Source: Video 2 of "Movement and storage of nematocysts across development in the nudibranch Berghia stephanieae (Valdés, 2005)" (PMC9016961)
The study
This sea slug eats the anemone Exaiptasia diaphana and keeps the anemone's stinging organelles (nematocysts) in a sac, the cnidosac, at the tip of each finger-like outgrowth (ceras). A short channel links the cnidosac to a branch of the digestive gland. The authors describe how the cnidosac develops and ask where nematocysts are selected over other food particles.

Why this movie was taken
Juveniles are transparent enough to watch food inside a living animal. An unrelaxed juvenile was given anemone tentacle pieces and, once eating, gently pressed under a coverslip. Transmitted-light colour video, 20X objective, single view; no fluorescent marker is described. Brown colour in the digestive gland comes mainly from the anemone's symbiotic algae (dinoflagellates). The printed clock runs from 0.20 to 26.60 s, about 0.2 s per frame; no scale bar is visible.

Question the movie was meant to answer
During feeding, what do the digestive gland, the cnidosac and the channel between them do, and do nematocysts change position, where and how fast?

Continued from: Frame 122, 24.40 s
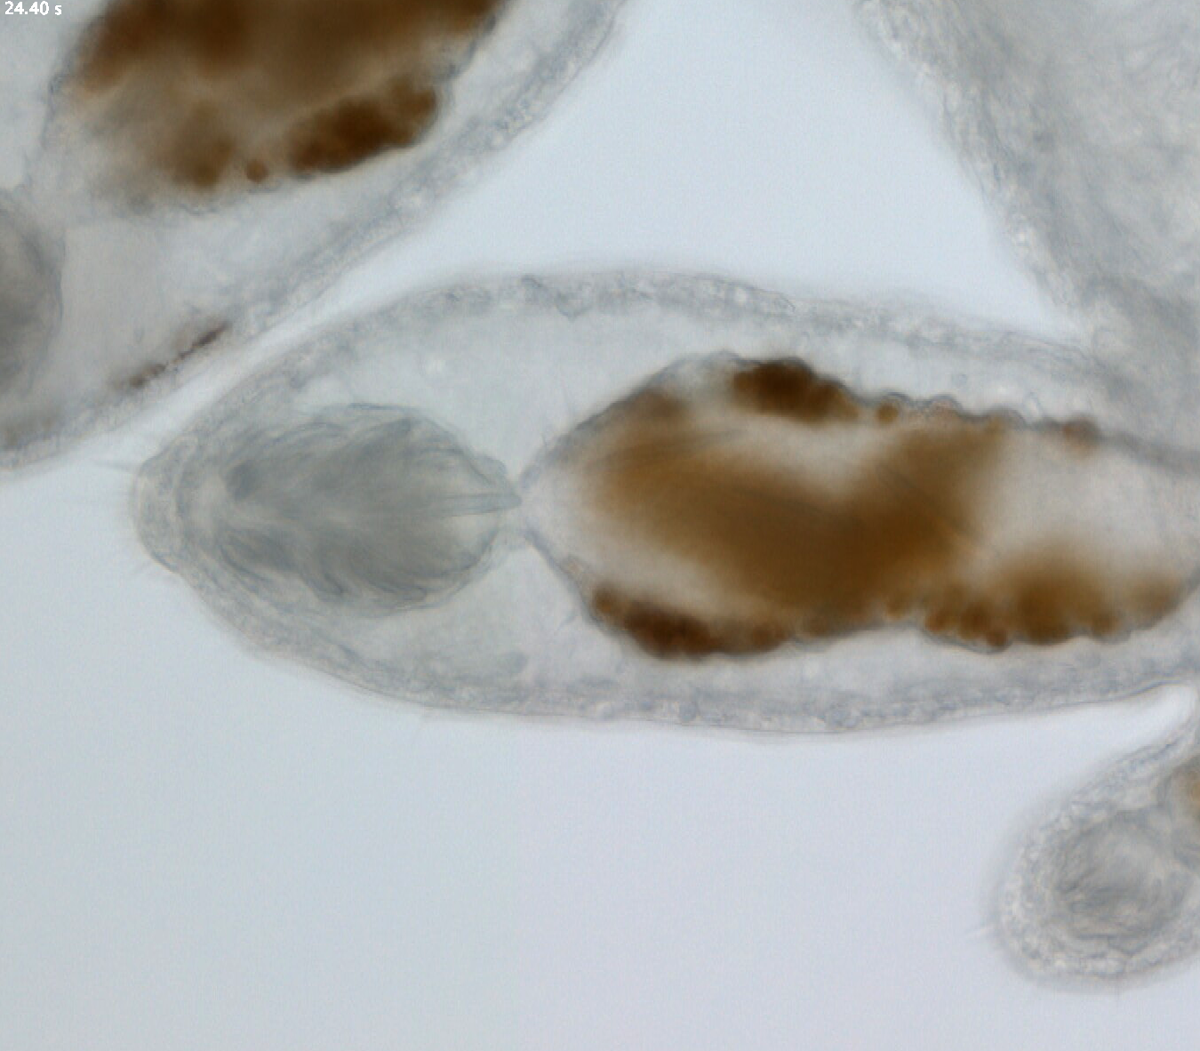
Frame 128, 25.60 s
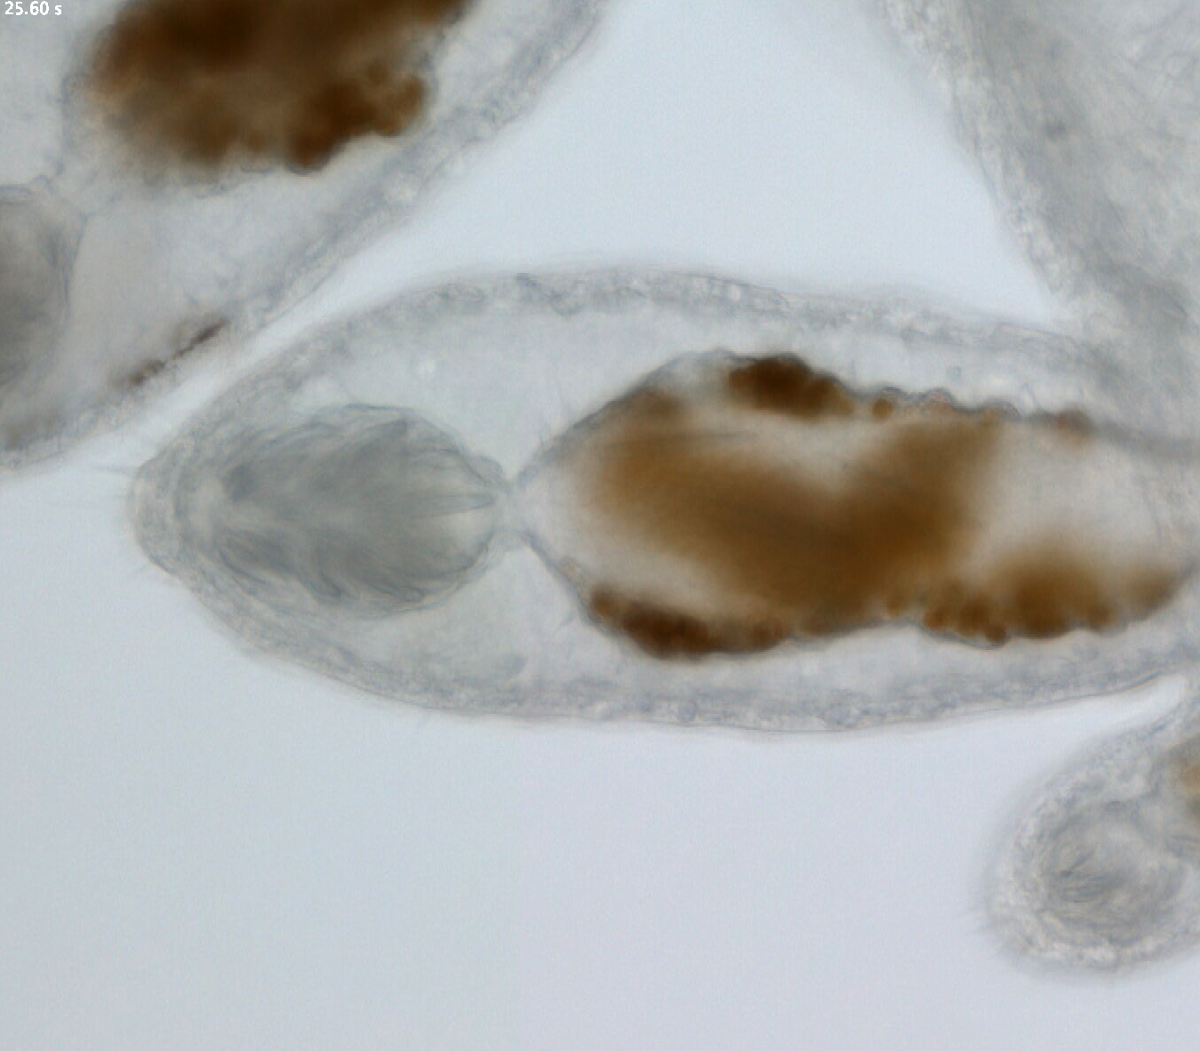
The channel now clears as the half-expelled nematocyst is taken back into the cnidosac. Its trailing end creeps tipward throughout the 1.2 s, by roughly a sixth of a capsule length, and by 25.6 s lies just inside the cnidosac's base. The base itself shifts only about a tenth as much, so the capsule moves relative to it and is truly passing through. The neck then looks thin and empty, and the cnidosac's base rounds off behind the capsule, probably as the channel narrows elastically or by muscle. No further capsule leaves the cnidosac in this interval.

The gland stays full without squeezing, its algal mass barely moves, and the cnidosac hardly changes size. A burst of pressure is thus unlikely to be driving the return; slight sustained pressure, cilia in the channel or pulling from the cnidosac side remain possible. No brown food visibly follows.

The larger neighbouring ceras's gland meanwhile retracts and bunches its wall clumps, drawing its cnidosac's base along. This again fits opposite phases, though linked pressure remains a guess.

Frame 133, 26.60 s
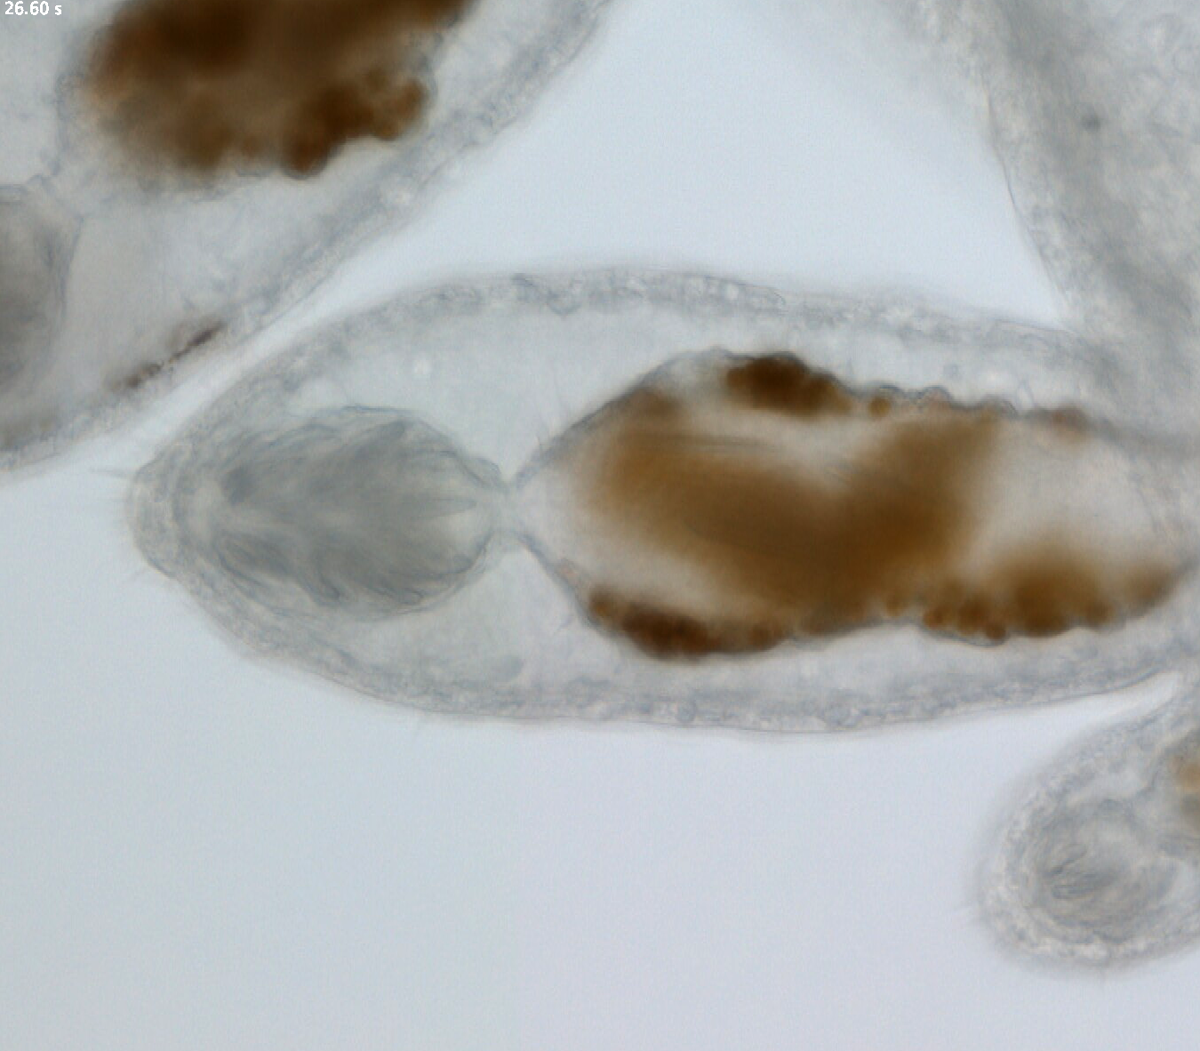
The returned nematocyst keeps creeping deeper into the cnidosac while the distal gland rests full. Through this last second the neck stays thin, with no nematocyst or brown food visibly passing, and the capsule's trailing end moves inward by roughly another tenth of its length. It has been regained, at least briefly; whether cnidophages have begun engulfing it cannot be seen.

The gland wall barely moves, while long slender capsules along one side of the algal mass become slightly clearer, probably through slow stirring or a small change in depth. The adjacent body and small ceras shift a little without producing flow here, so body movement alone does not drive transfer.

Overall, the movie shows nematocysts moving back and forth not only within the gland but also across the channel. The second contraction drove probably two into a swelling cnidosac near 15.6-16.0 s. The following refill drew at least one back out near 20.0-20.2 s and pulled another partway, which then crept back in. The channel therefore works as an intermittent two-way passage here, and lasting storage probably depends on capture inside the cnidosac. Because algae were never clearly pressed against the channel, selection there remains unproven.

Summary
Each ceras holds a blind digestive-gland branch joined by a narrow channel to a cnidosac already packed with nematocysts. The gland wall, probably muscular, repeatedly contracts and refills. Contraction sends fluid and slender capsules baseward (about 1.4-3.0 s and 15.2-17.8 s), while relaxation or inflow from the base returns them (3.8-6.0, 12.2-14.4 and 18.4-20.0 s). Between strokes, weak flow or cilia slowly turn the capsules. The cohesive algal mass mostly stays in place and hides capsules.

The first contraction only stirred food: the cnidosac did not swell and nothing crossed. In the second, the gland's end formed a cone, one capsule passed the neck at 15.6-15.8 s and probably another by 16.0 s, and the cnidosac grew about 8% in width and in length. As the gland refilled, the cnidosac shrank and at least one capsule was drawn out into the gland (20.0-20.2 s). Another slid into the neck by 21.0 s, held there, then crept back and was inside the cnidosac's base by 25.6 s.

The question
Largely answered for movement, not for selection. The gland contracts, refills and moves nematocysts both ways, at roughly 0.5 visible capsule length per second in the first refill and up to about 2.5 in backflow (16.2-16.8 s). Crossing the channel is faster, about one length in 0.2 s in either direction; the final return is far slower, about 0.1 length per second. Absolute speeds need a scale. The cnidosac swells on entry, drains during refilling and is tugged by the neck. The channel stays shut through most strokes but can pass capsules both in and out. No brown food visibly crossed, but algae never clearly tested the channel here.

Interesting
1. The cnidosac can lose what it has just received. Contraction may force fluid and loose capsules in, and refilling draw them out, unless cnidophages capture them first. Confidence is high that capsules left, moderate that these were recent arrivals. A sphincter could decide which strokes open the channel; related aeolids have one (PMC9670572). Test with high-speed, multi-focus imaging of labelled capsules, and muscle and cilia staining.

2. Slender capsules slip through or around algal food that hardly moves. This could enrich nematocysts before the channel, without recognition. Another movie from the same study, however, shows algae surging into a juvenile's cnidosac and out again, so the channel is not always a barrier, and selection after entry becomes more plausible. Confidence is high for the separate motion, low for a sorting role. Test by feeding inert rods and spheres of matched width and following which remain.

3. The gland of the larger neighbouring ceras sometimes retracts while this one fills or stays full (6.0 and 24.4-25.6 s). Local pacing or fluid exchange through shared ducts could explain it. Confidence is low, with few cycles seen. Test with longer recordings of several cerata without a coverslip, tracking tracer between branches.

